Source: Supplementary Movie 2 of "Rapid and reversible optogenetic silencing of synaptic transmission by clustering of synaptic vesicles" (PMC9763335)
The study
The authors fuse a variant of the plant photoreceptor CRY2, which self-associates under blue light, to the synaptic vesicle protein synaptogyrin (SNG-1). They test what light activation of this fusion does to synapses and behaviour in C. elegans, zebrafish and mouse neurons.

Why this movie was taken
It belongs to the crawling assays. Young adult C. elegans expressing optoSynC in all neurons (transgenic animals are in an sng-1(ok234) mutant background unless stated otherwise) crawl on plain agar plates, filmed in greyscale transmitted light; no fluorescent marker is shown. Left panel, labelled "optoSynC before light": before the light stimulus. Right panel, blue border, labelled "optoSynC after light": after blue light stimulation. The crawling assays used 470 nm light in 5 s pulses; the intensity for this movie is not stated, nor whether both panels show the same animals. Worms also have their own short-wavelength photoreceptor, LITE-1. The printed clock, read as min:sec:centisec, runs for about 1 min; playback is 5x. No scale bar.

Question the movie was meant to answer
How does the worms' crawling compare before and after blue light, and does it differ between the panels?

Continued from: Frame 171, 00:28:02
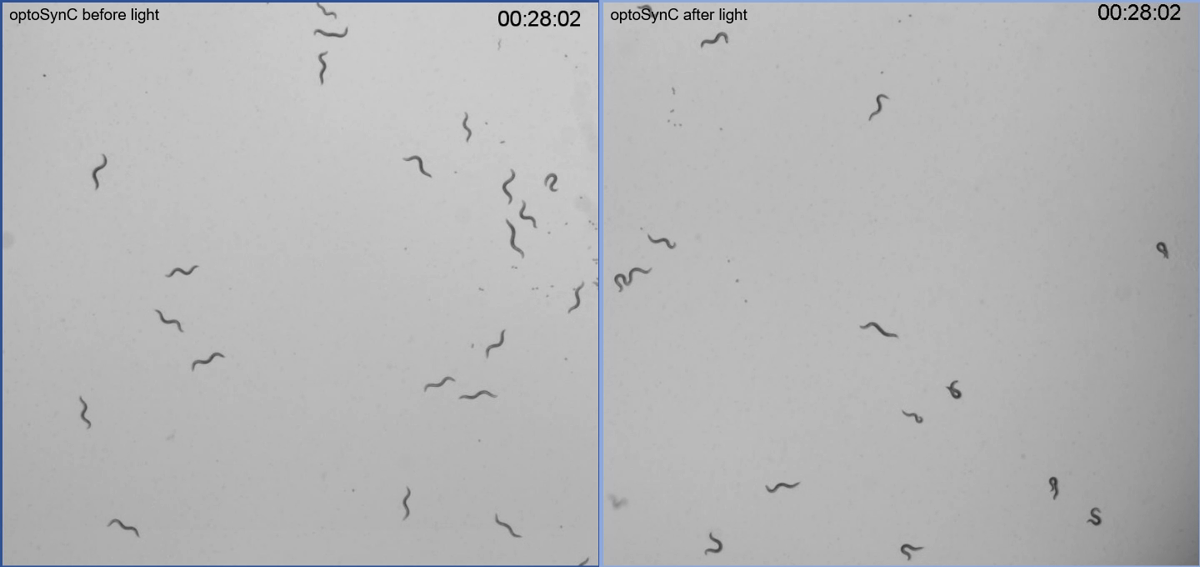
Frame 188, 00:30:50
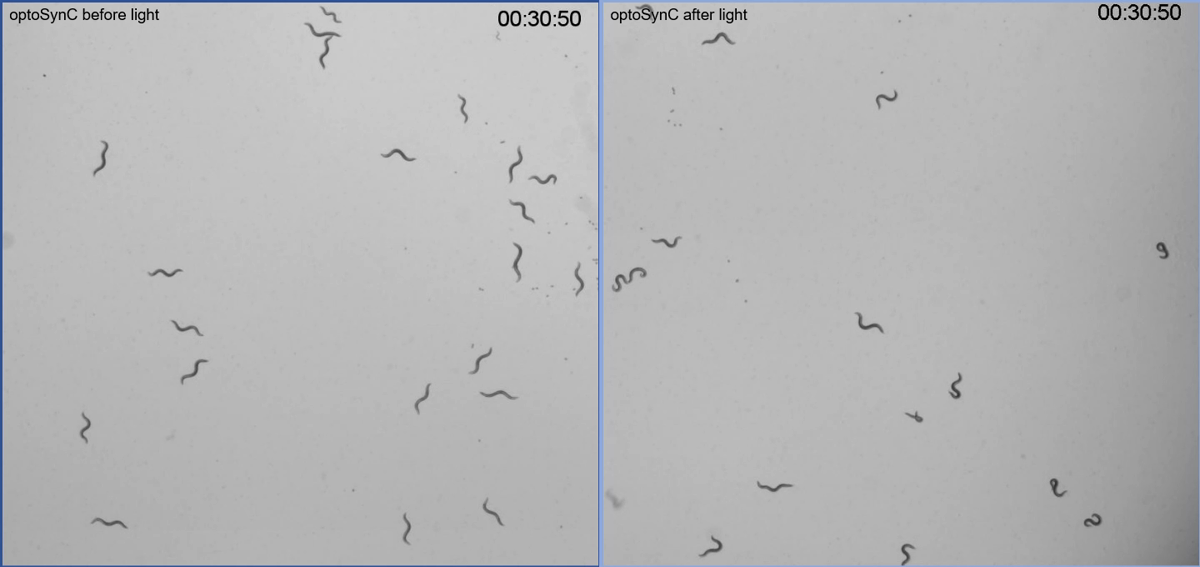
The worms after light do eventually release their coils, so the circuit's switch to the opposing side is delayed rather than blocked. Of the three looped animals, one opens progressively from about 1 s onward into a 2-like curve. A second stays coiled for over 2 s and then loosens into a tight S within the last half second, while the third only slackens slightly. Release still brings little travel, and the small worm folds one end back onto its body, so deep bending also starts anew. Probably enough transmission remains to relax the contracted muscle, but its build-up is slow and variable. The best mover again gains only about a quarter of a body length.

The unstimulated question-mark worm opens into a regular wave over about 2.5 s while moving toward its neighbour, coupling release to some progress. A nearby worm steers through a steep bend as it advances, and most others gain about a third to half of a body length.

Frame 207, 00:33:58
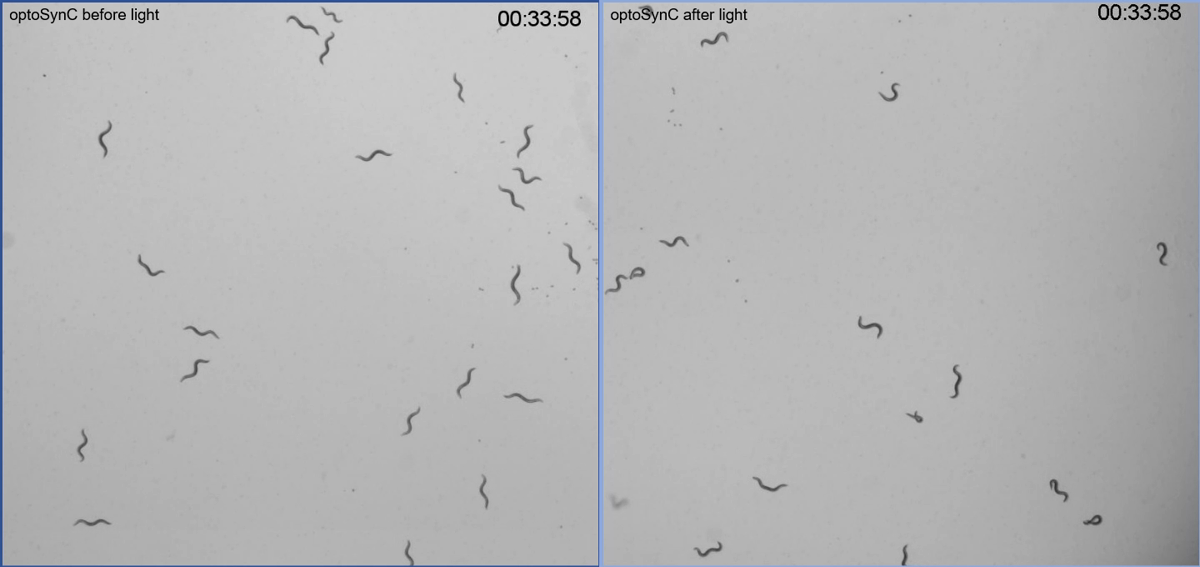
The worms after light keep entering and leaving deep coils out of step with one another, and about five are coiled at once near 32 s. This suggests that each motor circuit runs its own slowed cycle, rather than all animals escaping at one moment. A worm looped at one end opens within about 1.5 s into a shallow wave almost in place. The far-edge worm, which closed its ring about 14 s earlier, stays curled for roughly that long and then opens into a question mark. Meanwhile two others close one end into a loop, and the small worm keeps one end folded back. The best mover gains less than a fifth of a body length. In other work, worms with a defective acetylcholine transporter, unc-17(e245), coil strongly and move very little (PMC8664489). Reduced release after vesicle clustering could therefore produce both deficits here, although this movie does not measure release.

Most unstimulated worms still cover about a third to half of a body length with smooth, moderate bends. Two crossed worms separate, and another bends steeply as it meets its neighbours yet keeps advancing. One reshapes almost on the spot, so even without light, pace varies.

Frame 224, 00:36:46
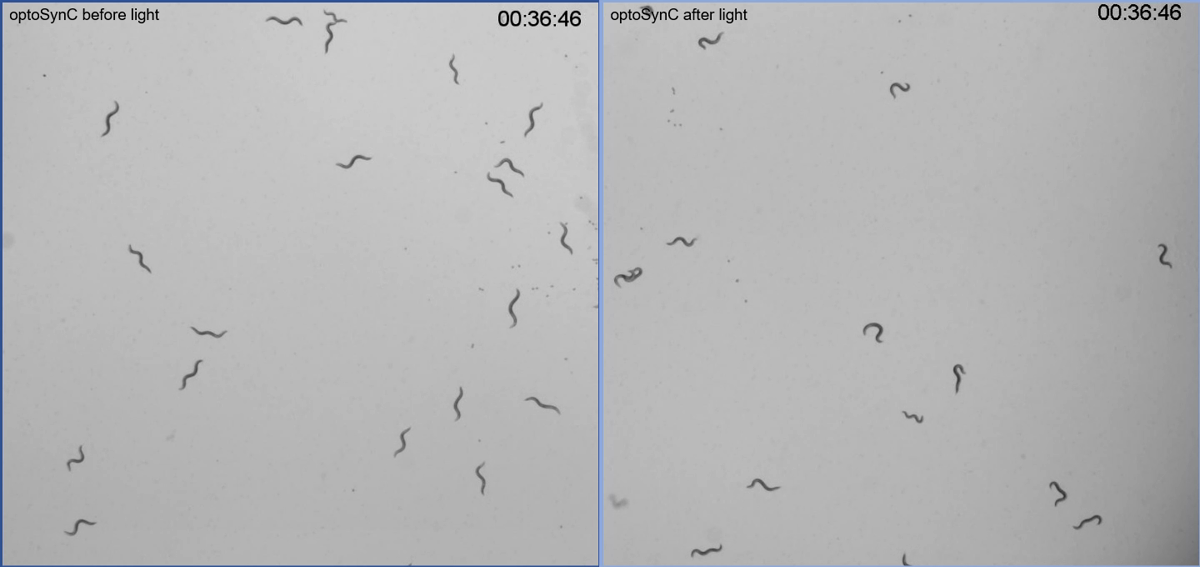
The worms after light probably lose ground for two reasons: their bends cycle slowly, and their body waves are so deep that each cycle would carry them only a short way. This refines my early emphasis on bending frequency alone. The worm that had closed one end into a loop opens over about 1.8 s into a shallow S, almost in place. The small curled worm unfolds into several tight alternating bends, again without travelling. Two others go from waves to a hook and a question mark. Beside the edge of the field, one looped worm stays coiled while its neighbour creeps onto it by about a quarter of a body length, among the best progress in this group. Weak, delayed transmission to the opposing muscle would let each bend grow before it is cancelled, though release is not measured here.

Most unstimulated worms again gain about a third to two thirds of a body length with moderate bends. Two neighbours advance side by side, and one worm bends steeply yet still moves on.

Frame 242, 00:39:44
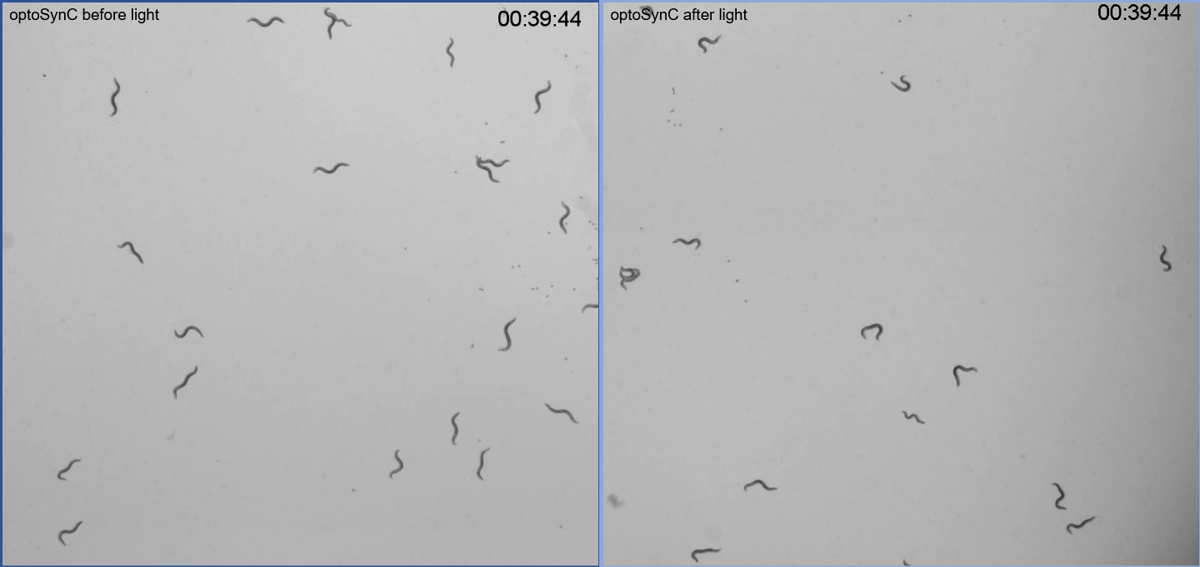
The worms after light can sometimes release a tight bend quickly, yet they still gain little ground. The slow release I described therefore varies from bend to bend and is not a fixed limit. One worm curls an end almost closed within about 1 s, loosens it over roughly the next second, and ends in a hook nearly where it began. Another loses its opposite curve and goes from a question mark to an arch, a third opens a hook into an angled curve, and a fourth unfolds into an S. The small worm barely changes its tight waves, and the two at the field edge tangle further. The best mover gains only about a quarter of a body length. Uneven residual transmission probably lets some switches succeed while the overall wave stays slow.

Most unstimulated worms again advance about a third to two thirds of a body length while passing moderate bends. The two side-by-side neighbours converge and overlap, and a touching pair holds its place, so contact may locally slow progress.

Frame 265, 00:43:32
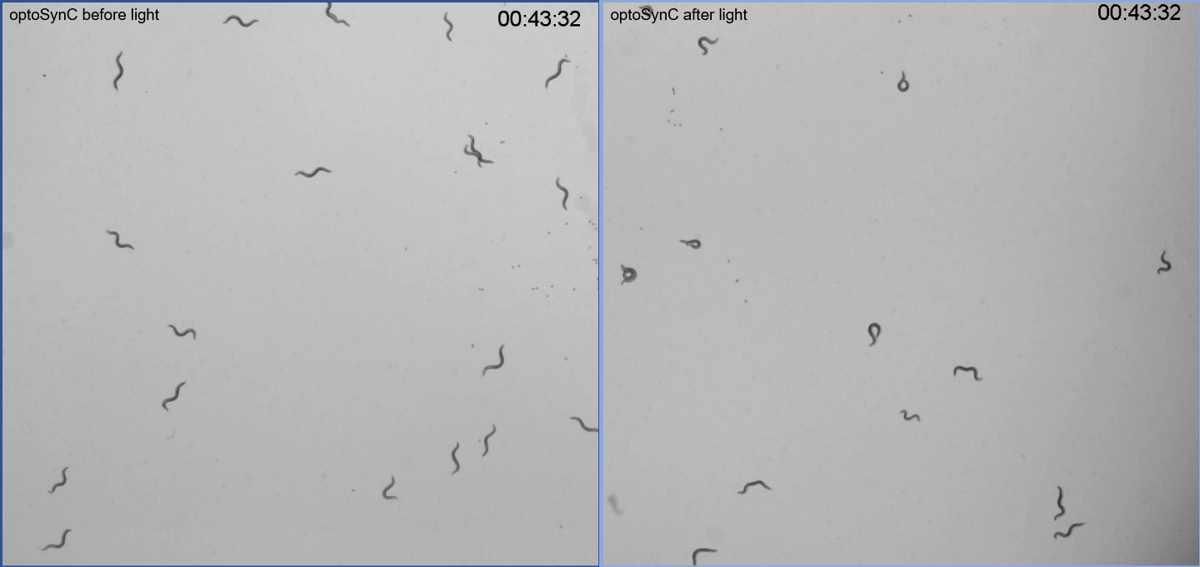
A new group of deep coils forms in the worms after light: three animals close one end or the whole body into a loop within about 1 to 3 s, and none fully reopens. One hook becomes a ring that later frees a short end, an arch closes and then slackens into a loop with a free end, and a shallow wave curls one end shut, all almost in place. The tangled pair at the field edge also winds into a common ring. The three closures come close together, so my "out of step" description was too general; a shared cue or chance could explain this. Others still change shape, one hook becoming a broader, two-ended arch, so alternation persists. Excitation probably still contracts one side, while weak or delayed release fails to switch the bend promptly.

No unstimulated worm closes such a loop. Most travel about 0.4 to 0.6 of a body length in these 3.8 s, two neighbours pass in opposite directions, and one deepens its bend while advancing. The two that converged earlier stay crossed throughout, so contact can hold unstimulated worms too, and one lone worm reverses its curves with little travel.

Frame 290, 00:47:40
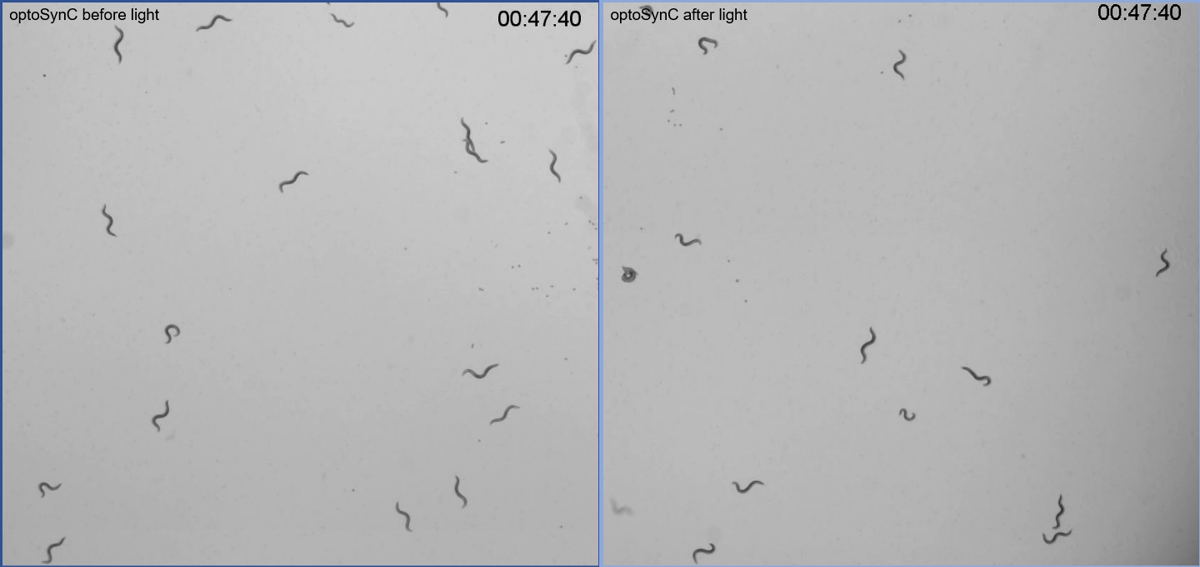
The worms after light release all three of the latest deep coils, so their circuits can still switch to the opposing muscle, with timing that varies between animals. Two loops are already opening within about 0.7 s. One becomes an S that shifts roughly 0.4 of a body length, and the other unfolds more gradually over about 2.5 s. The third stays closed for about 2 s, then opens into a wave nearly in place. The closures clustered last time, but this staggered release makes a shared cue for the whole cycle less likely. The tangled pair at the field edge does not release and stays wound in a tight ring. Two arched worms form opposite curves with little net travel. Residual release is probably enough to end each bend, but too slow for efficient crawling.

Most unstimulated worms gain about a third to two thirds of a body length in these 4 s. However, one curls an end nearly closed, probably starting a turn, another stops reshaping for about the last 1.3 s, and the crossed pair remains overlapped. Deep bends, brief pauses and long contacts are therefore not unique to light; the frequency of deep bends and the poor travel that follows distinguish the groups.

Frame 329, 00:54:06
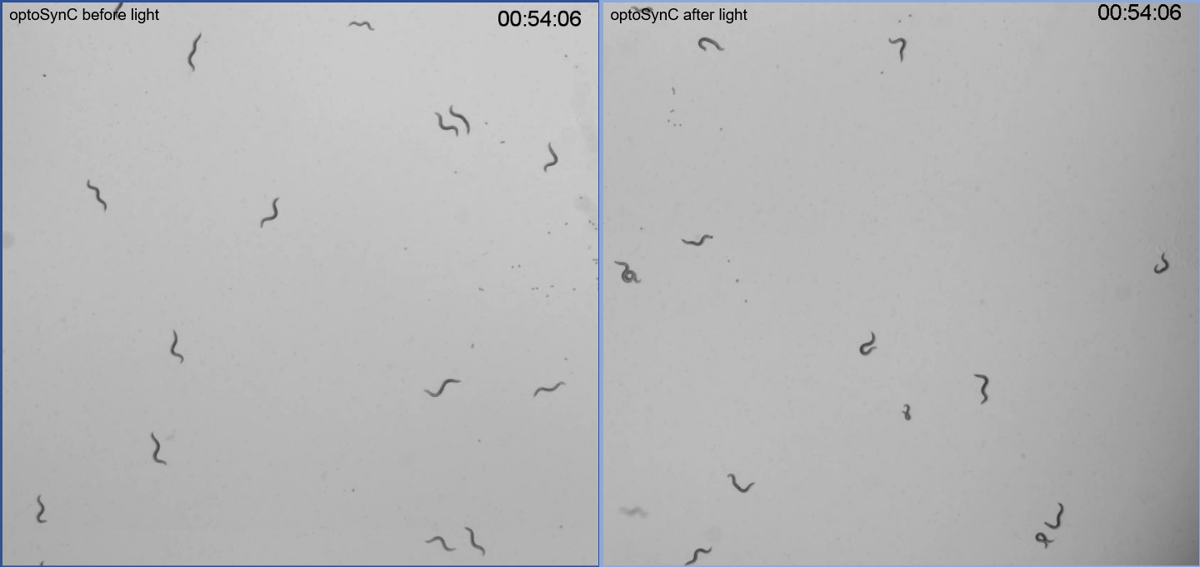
The speed gap now shows more clearly over about 6.4 s. Most unstimulated worms cover roughly 0.5 to 1 body length, the best about 1.1, while those after light typically gain 0.15 and at most about 0.4, and several stay nearly in place.

An unstimulated worm curls into a closed ring within about 1 s, opens by about 3 s, then resumes a regular wave and moves on slightly. Closed loops are therefore not unique to light. Another crawls forward, then backs up along its path from about 4 s, probably as its premotor interneurons switch to backward drive. The crossed pair comes side by side after some 15 s of contact.

After light, three worms close or nearly close one end, including the small one, and mostly stay that way. The tangled pair at the field edge remains a tight ring for over 4.5 s before one end works free. Opposing-side drive probably builds too slowly to match the quick unstimulated release. I see no trend towards recovery, so the deficit outlasts this recording's first 54 s.

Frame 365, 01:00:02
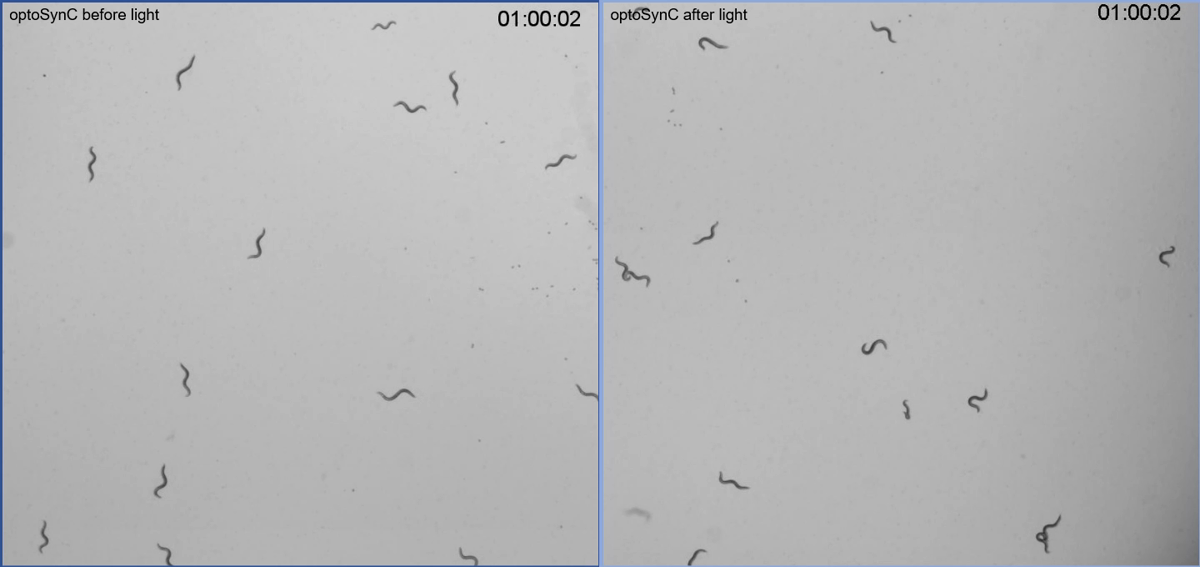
By the end of the minute the worms after light still have slow crawling rather than paralysis, and their circuits are releasing bends that recently looked stuck. A worm near the middle of the group closes into a ring for about 2 to 3 s, then opens into an S almost in place. The curled worm at the far edge opens within about 2 s, and the tangled pair spreads into waves while still touching. One worm at the lower edge stays looped, and its slow neighbour comes to lie across it. The fastest gains about half a body length in 6 s and most gain far less.

Unstimulated worms mostly cover 0.6 to 1 body length. Two crawl apart. The worm that had begun backing up continues for about 2 s, curls into a C, unbends within about 3 s and sets off in a new direction. This is the reversal-then-deep-turn sequence by which C. elegans normally reorients, so its circuit links backward drive, turn and renewed travel.

In other work CRY2 clusters persist after a brief flash and then disassemble (PMC5482817), probably over minutes, so the absence of clear recovery fits lasting vesicle clustering. This movie shows neither vesicles nor release, and it lacks a light-only control.

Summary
A worm crawls when premotor interneurons and cholinergic and GABAergic motor neurons alternate contraction and relaxation of opposing muscles, which needs a steady vesicle supply. Throughout the minute, unstimulated worms pass moderate bends along the body at about 0.3 cycles per second and typically gain about 0.4 body length every 3 s. They cross the field, meet and mostly separate. Their deep bends resolve quickly: the worm ringed at 0 s unwinds by about 3 s, another closes and opens between about 48 and 50 s, and one reverses at about 52 s, curls into a C and leaves in a new direction by 60 s.

After light, the typical worm gains about 0.1 body length per 3 s. It still alternates, but at about 0.1 cycles per second and with deeper bends. Loops occur throughout; about four or five worms are coiled at once near 32, 43 and 53 s, and they open at staggered times. One ring lasted about 14 s (18–33 s). I saw no recovery by 60 s: both groups slow slightly over the minute. Light-induced vesicle clustering probably slows transmission without abolishing it, but neither vesicles nor release is visible.

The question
Worms after light crawl about four times more slowly than unstimulated worms, and they bend and coil more deeply, but they are not paralysed. The movie answers this behavioural comparison clearly: average gains per 3 s were 0.19–0.62 body length among unstimulated worms and 0.05–0.18 after light, without overlap. A roughly threefold lower bending frequency explains most of the gap; deeper bends, giving less travel per cycle, account for the rest. Over the whole minute, three light-treated worms, including the one near the top left of their group and the one at the far edge, end within about half a body length of where they began, and the best drifts about 2.5. Four unstimulated worms that could be followed throughout end about 3 to 6 body lengths away.

It answers the cause only partly. There is no light-only control, the panels may show different animals, and the time since light is not stated. LITE-1 could contribute to turning, but it speeds worms up during strong 470 nm light in other work (PMC12135013), so it less readily explains slowing. In the paper's swimming movie, movement falls to about a third within seconds of one 5 s pulse and has not returned 25 s later, which fits a lasting deficit but also lacks that control.

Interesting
Deep, lasting coils (18–34 s and 40–48 s): the switch to the opposing muscle may be delayed, perhaps by unequal loss of cholinergic and GABAergic output. I am fairly sure that coiling is commoner after light, but unsure why. Test: express optoSynC in one neuron class at a time, measure curvature, and include a *lite-1* background.

Uneven slowing: one worm drifts 2.5 body lengths while others stay in place, and bends release at different speeds. Fusion level or residual release may vary, but unstimulated pace varies too, so my confidence is moderate to low. Test: track individuals before and after light, then compare speed with fusion level and synaptic currents.

Pairs that stay together: two light-treated worms at the field edge touch from the start, part at about 14–26 s, wind into a common ring at about 43–52 s and still touch at 60 s; a second pair is touching by the end. They may be too slow to separate, or may respond poorly to touch. However, one unstimulated pair also stayed in contact for about 15 s, so confidence is low. Test: score contact durations and gentle-touch responses, with speed-matched controls.

